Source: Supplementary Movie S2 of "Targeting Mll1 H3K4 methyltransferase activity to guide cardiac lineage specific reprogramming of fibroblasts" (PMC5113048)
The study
The authors transduce mouse embryonic fibroblasts with a polycistronic retrovirus carrying Mef2c, Gata4 and Tbx5 (MGT) to turn them into cardiomyocyte-like cells (iCMs), and test how inhibitors of the H3K4 methyltransferase Mll1, such as MM408, affect the process.

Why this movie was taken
Movies S1 and S2 belong to the beating assay of MGT-transduced cultures with and without MM408. The caption does not say which is which; by analogy with the later pair (S5 treated, S6 untreated), this is probably the culture without MM408, but that is unsure. The age is probably 3 to 4 weeks after transduction, also unsure. It is a single panel that looks like transmitted light with an orange tint and a dark purple upper right corner. The colours do not appear to report a marker; the fibroblasts carry an alpha-MHC reporter, but no reporter signal is evident. There is no printed clock, label or scale bar, and the frame interval is not given.

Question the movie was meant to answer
Do any cells in this culture contract spontaneously, and if so, where and with what rhythm?

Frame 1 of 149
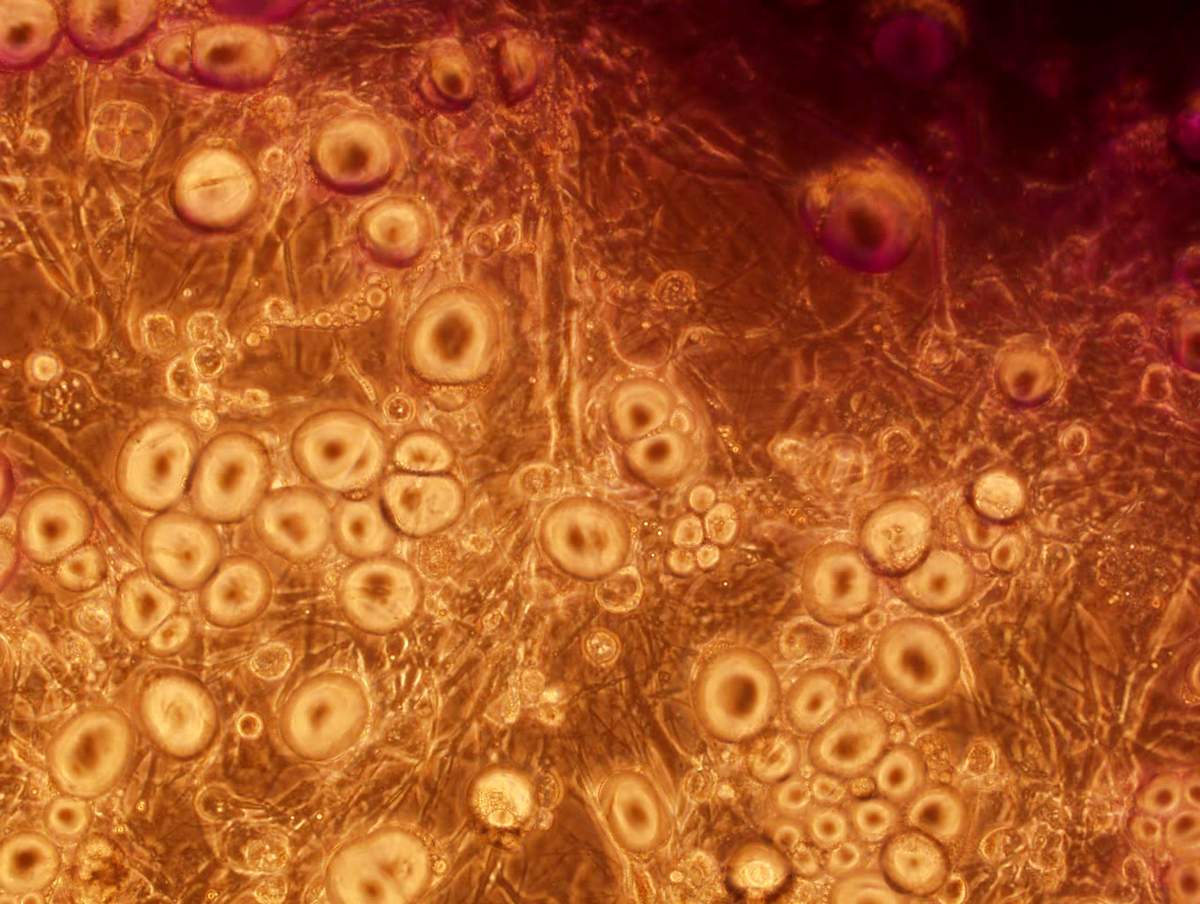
This culture began as mouse embryonic fibroblasts that were given Mef2c, Gata4 and Tbx5, transcription factors that together can open cardiac genes and repress the fibroblast programme. In other reprogramming work, only a minority of cells get as far as working sarcomeres, calcium handling and pacemaker-like excitability. In those that do, each spontaneous depolarisation releases calcium, myosin pulls on actin, and the cell shortens and then relaxes, tugging on its neighbours. Mll1 writes H3K4 methylation at active genes, so inhibiting it might weaken competing programmes; this is probably the culture without inhibitor.

The fibroblast-like cells now form a dense, layered mat of elongated, interwoven cells and probably matrix, which could carry force from any contracting cell. Among them sit many large, smooth, highly refractile spheres, some single and others in clusters of smaller ones. These are most likely lipid droplets in adipocyte-like cells, suggesting that part of the population has taken a fat fate, although without a lipid stain or marker swollen vacuoles remain possible. No cell can be called an iCM by shape alone, and no striations are resolvable. One still frame cannot show beating; the test is whether any patch shortens and recoils repeatedly, which drift would not do.

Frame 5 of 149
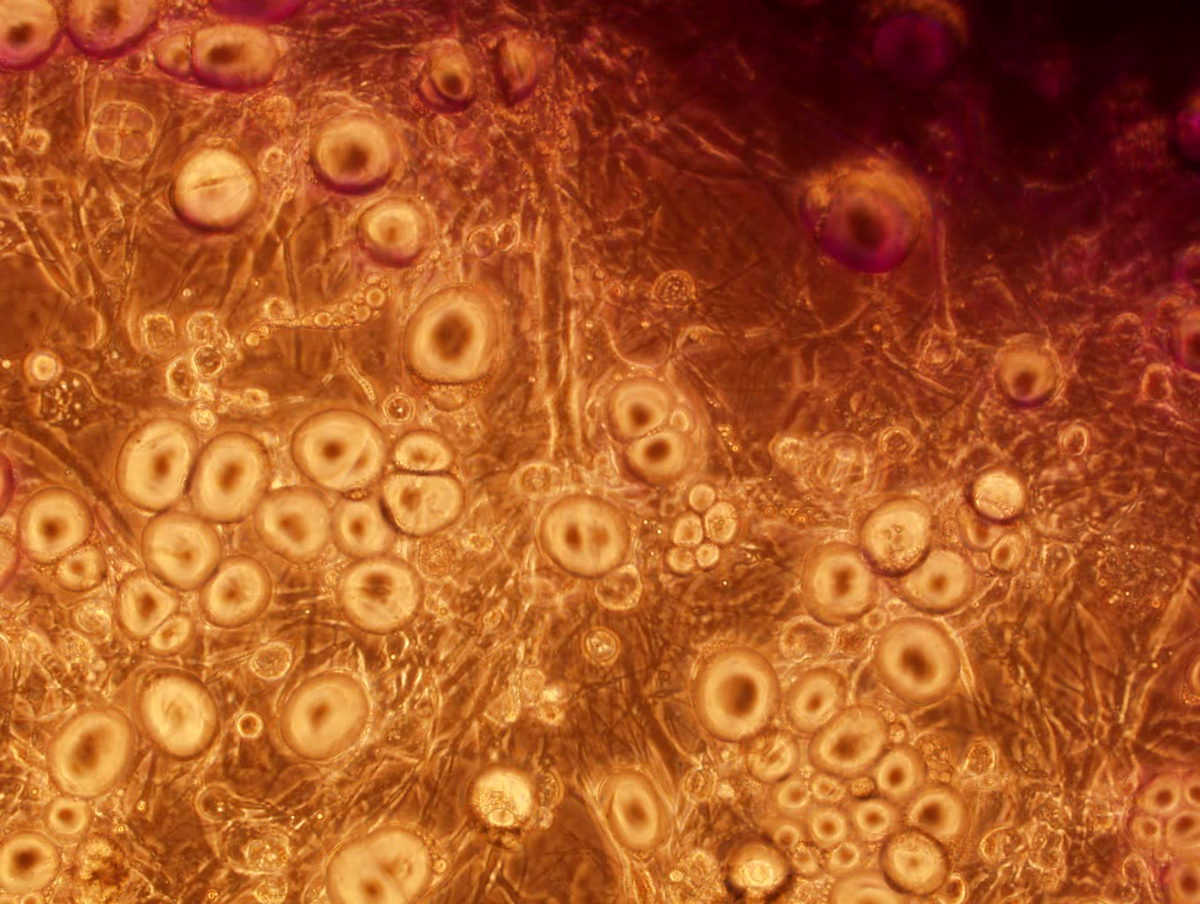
Cells along the strand bundle probably already contract, weakly, in these first frames. The large droplet below the bundle, the one with two dark centres, moves slightly toward the strands at frame 2, is back at 3 and 4, and moves again at 5 by about 2% of its own width, with its two centres more equal. The strands shift at the same moments, and the paired droplets and the cluster of small droplets move about half as far. Far from the bundle, near the dark corner, almost nothing moves, so stage drift cannot explain it.

A brief pull that reverses within one frame suits an iCM: calcium released from stores would let myosin shorten the cell, and the stretched mat would spring back once the calcium is cleared. A lens-like droplet makes a good local strain gauge, because a small tilt changes its refraction. Two small strokes three frames apart are only a hint of rhythm, and neither calcium nor the force-generating cell is visible.

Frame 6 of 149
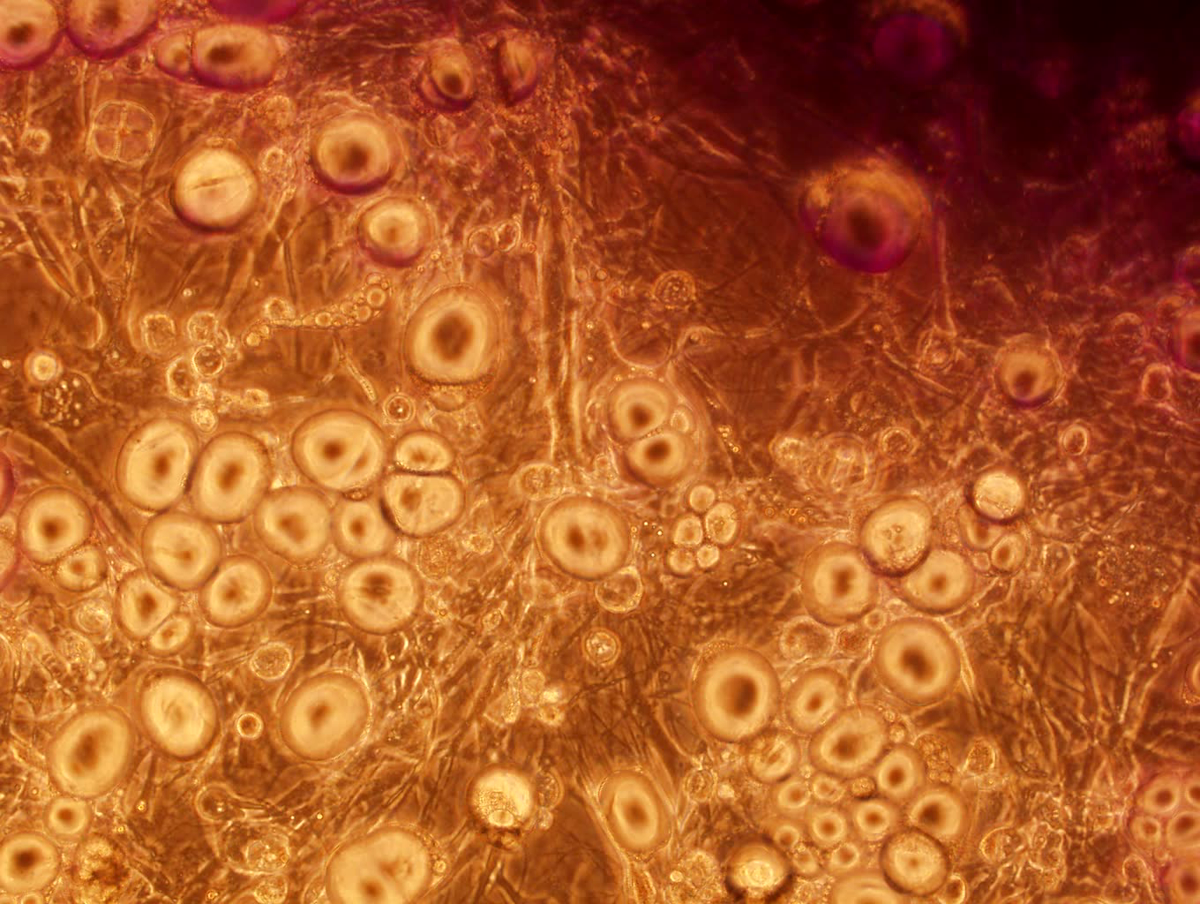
The cells along the strand bundle relax. The droplet with two dark centres, drawn toward the strands at frame 5, is back at its earlier position, and its centres are less equal again, with the left one dominant. The tiny granules beside it and the strands return together. Unequal centres therefore mark the relaxed state, and even centres mark the pull.

Recoil within a single frame fits calcium being cleared, myosin letting go of actin and the stretched mat springing back, although only the movement is seen. The whole field also brightens a little at this frame, but that is a uniform exposure change and cannot by itself move one region and leave the area near the dark corner in place. Pull and recoil have now been seen together, so a local contraction is the best reading; whether it recurs regularly is still open.

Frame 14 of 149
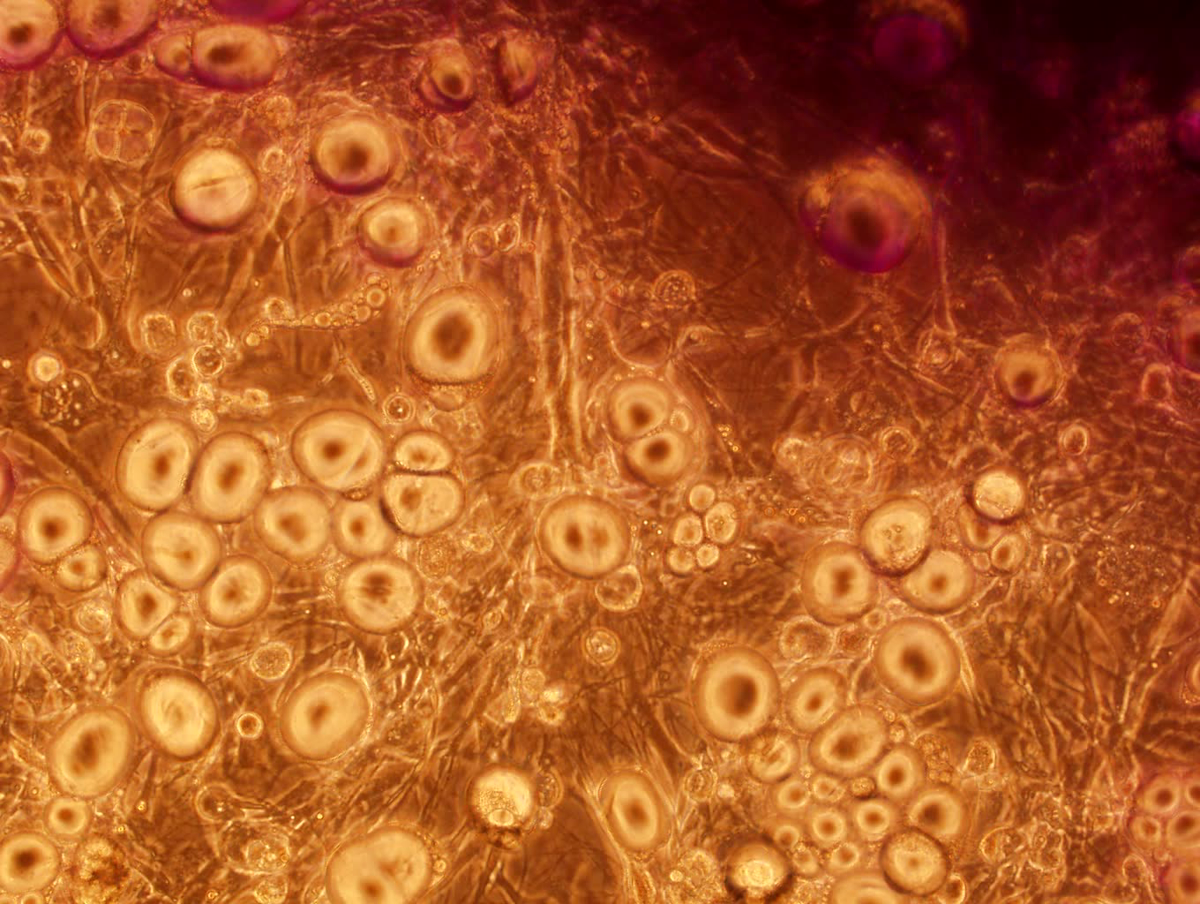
The cells along the strand bundle keep contracting weakly, at frames 8, 11 and 14, again three frames apart. Each time the droplet with two dark centres shifts toward the strands by only about 1% of its width, the strands and the paired droplets move with it, and all are back in place one frame later. With the pulls at 2 and 5 this makes five evenly spaced strokes, which points to repeated spontaneous excitation in an iCM-like cell or a small coupled group.

The strokes differ in size. The beats may really vary in force, or each twitch may be so brief that most exposures catch only its rise or its tail. Around the large dim droplet near the dark corner, the thin process and the small round cell at its base show no clear pull, so the force fades with distance. Beside the small-droplet cluster, a translucent cell slowly changes its inner outline without recoil, so this is not beating.

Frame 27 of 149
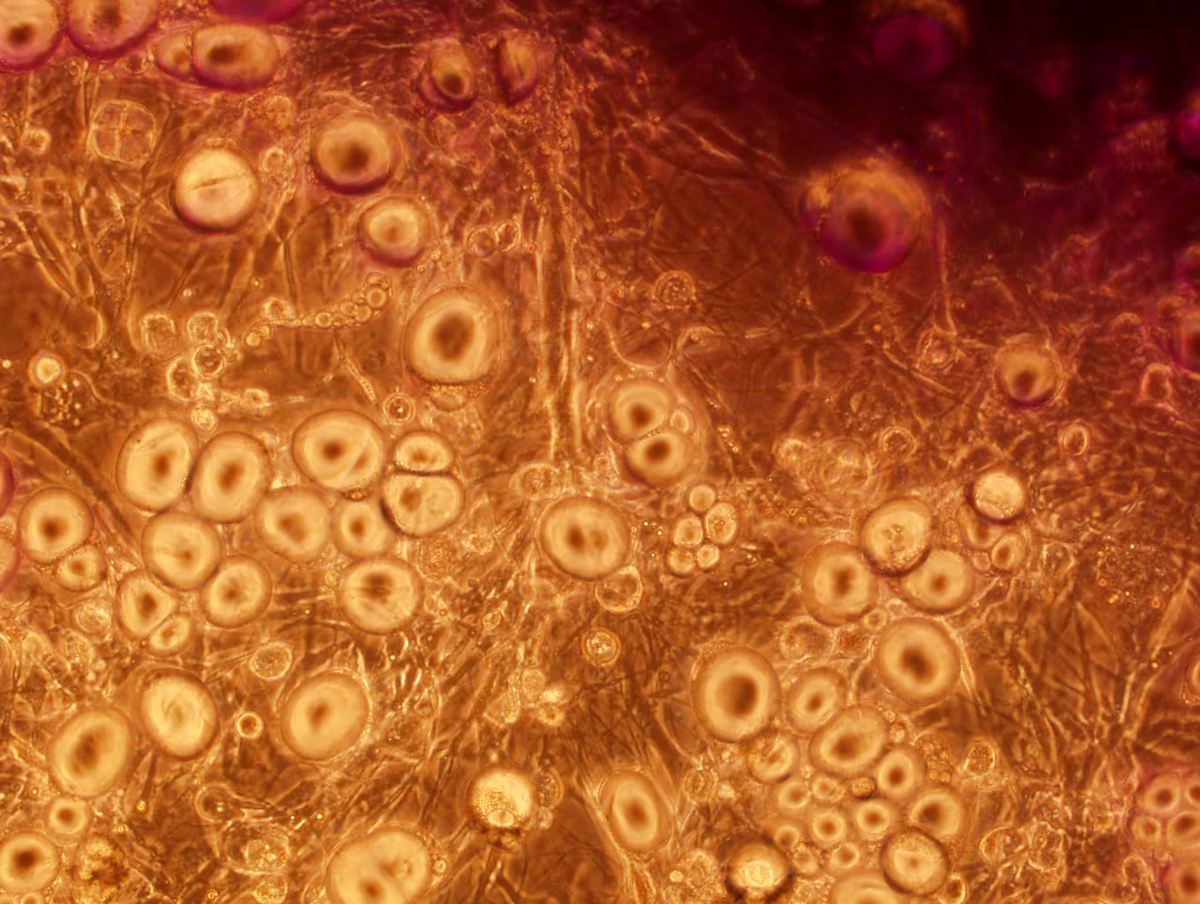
The cells along the strand bundle contract four more times, at frames 17, 20, 23 and 26, and relax fully between strokes. The pulls stay small, moving the droplet with two dark centres by about 1% of its width, slightly more at 23. The three-frame spacing has held since the movie began, which favours a regular, pacemaker-like cycle, probably repeated depolarisation and calcium release, over chance twitches.

The row of small droplets beside the large oval one keeps its curve and spacing, so little of the pull reaches it. The paired droplets nearer the clustered ones also keep their flat shared boundary. Fine texture around the beads becomes crisper as an out-of-focus shadow, probably floating material, passes over them, so this is not a cell response. The strokes could be weak because few sarcomeres work against a stiff mat, or because the exposures miss the peak of each twitch; the size alone cannot tell.

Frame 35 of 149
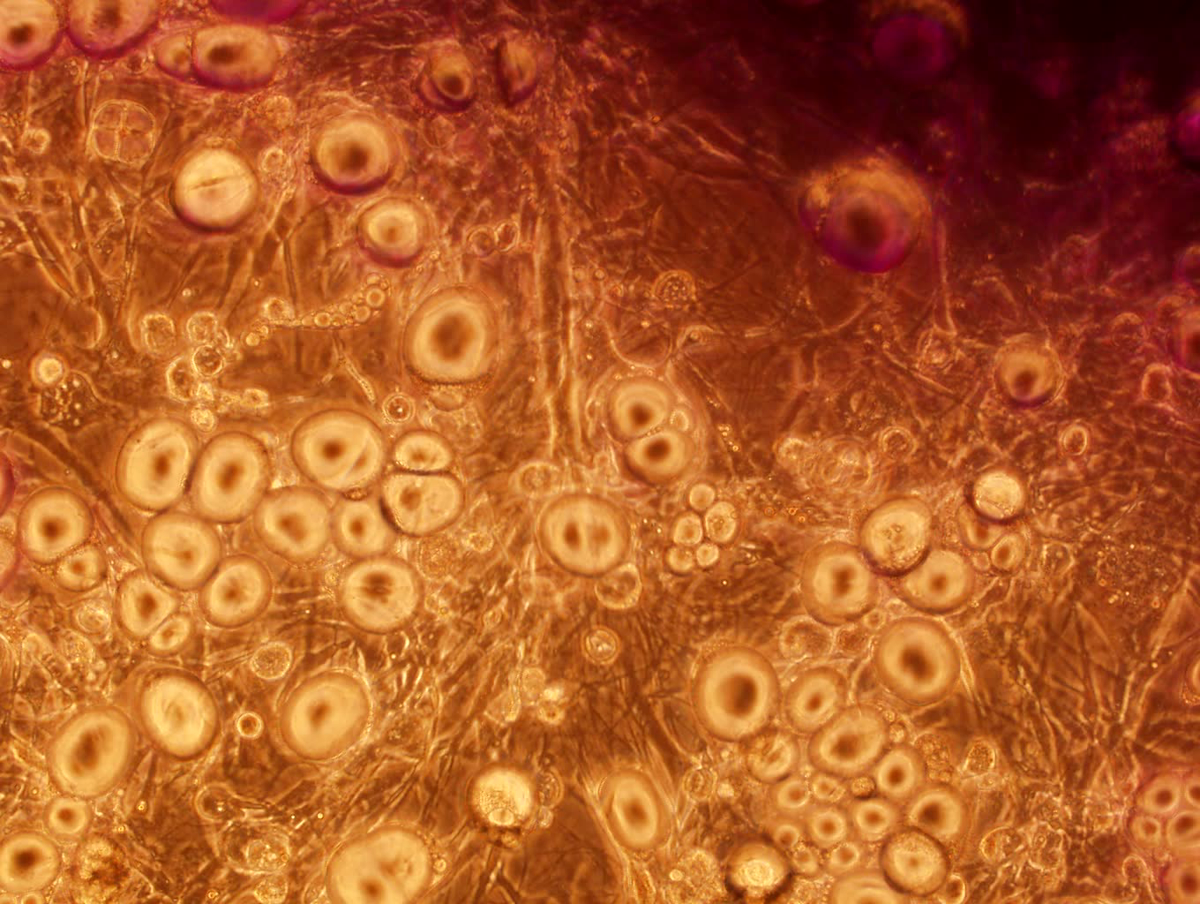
The contracting cells along the strand bundle now show their strongest stroke so far. Small pulls at frames 29 and 32 keep the three-frame rhythm, and at 35 the droplet with two dark centres is drawn toward the strands by about 3% of its width, more than twice as far, while its centres even out and separate. The small round cell below it follows, and the strands change texture as they shift.

The neighbouring paired droplets and small cluster move too, about half as far, and the droplets at the upper end of the bundle move the opposite way, toward its middle. Tissue at both ends being drawn inward means that the bundle shortens along its length, as an iCM or a chain of them would do; drift or refocusing would not. The larger stroke may be a stronger beat, or an exposure that fell closer to the peak of a brief twitch. Because the rhythm did not change, the second seems somewhat likelier.

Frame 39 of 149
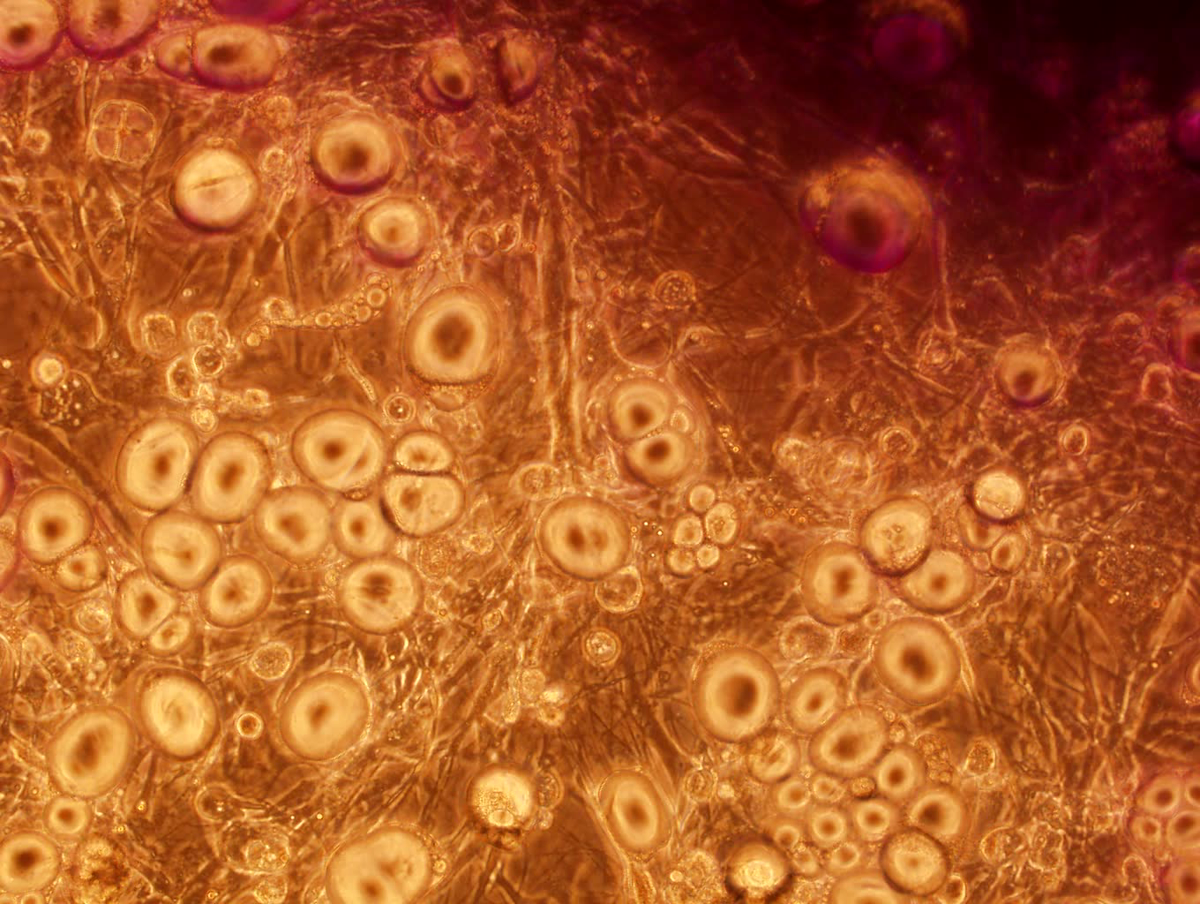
The cells along the strand bundle relax, contract again and relax, the behaviour expected of working iCMs. The droplet with two dark centres recoils by frame 36 and its left centre dominates again; it rests through 37, is pulled at 38 by about 4% of its width, and has recoiled by 39. The strands and the small ring-shaped cell at their lower end go with it.

The force spreads through the mat and weakens with distance. At 38 the paired droplets move about half as far as this droplet and the large oval droplet about a quarter as far, while the tissue near the dark corner hardly moves. Such graded, reversible motion around one site argues against drift or refocusing. Myosin-driven shortening followed by calcium removal and elastic recoil probably explains each cycle. The recoil is all but complete within one frame, so the time course of a twitch is not resolved.

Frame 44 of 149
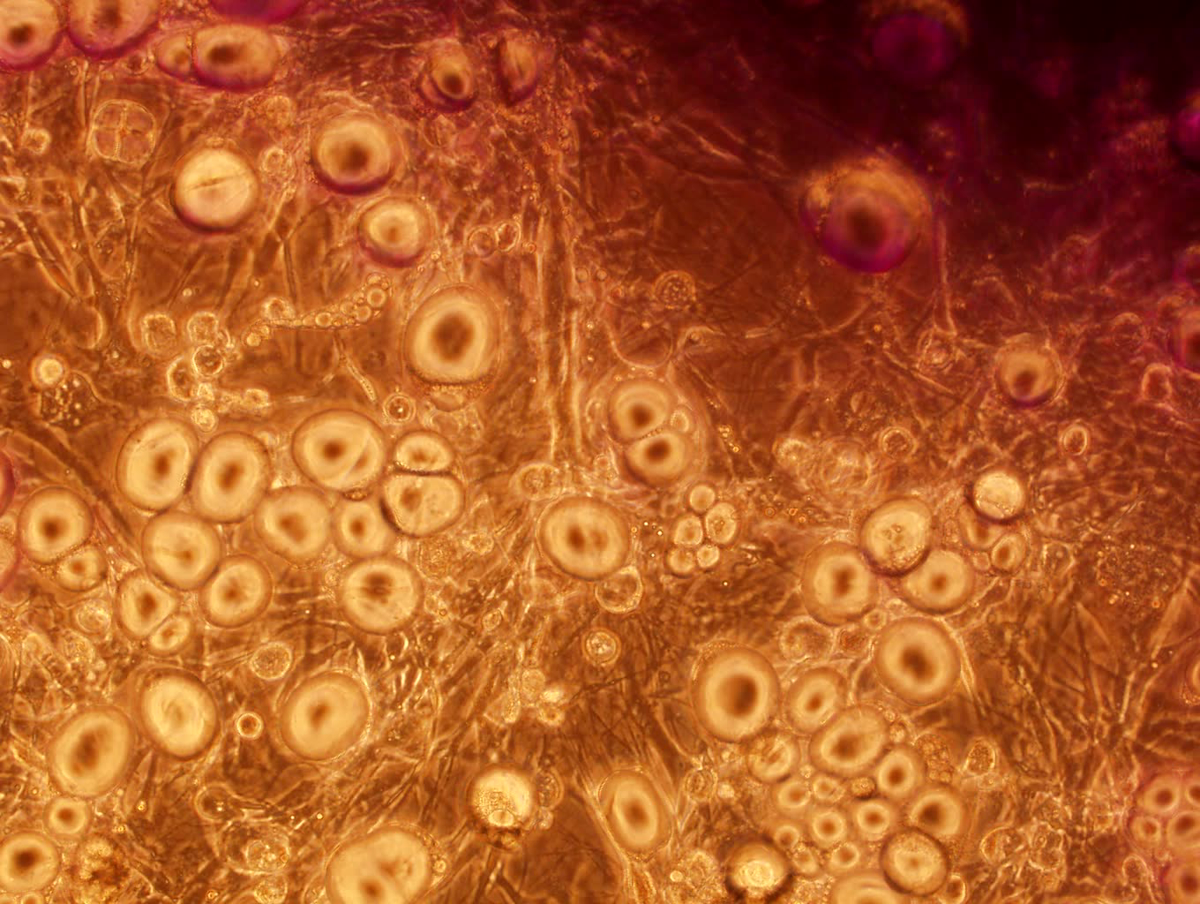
The cells along the strand bundle contract once more, at frame 41, and then no stroke is recorded through 44. At 41 the strands shift and lose definition and the droplet with two dark centres smears, moving about half as far as at 38, as expected if the tissue was moving during the exposure. By 42 both are sharp and nearly back in place. The paired droplets move too, about half as far.

This stroke looks different from earlier ones of similar size. The upper end of the bundle has already moved a good deal while the lower end has moved little, so the exposure probably caught the contraction while it was still rising. A stroke due at 44 is absent: every gauge around the bundle is at rest. The cells may have skipped a beat, or this beat may have come slightly late and fallen after the exposure. The rhythm since the start of the movie makes a small delay the likelier reading.

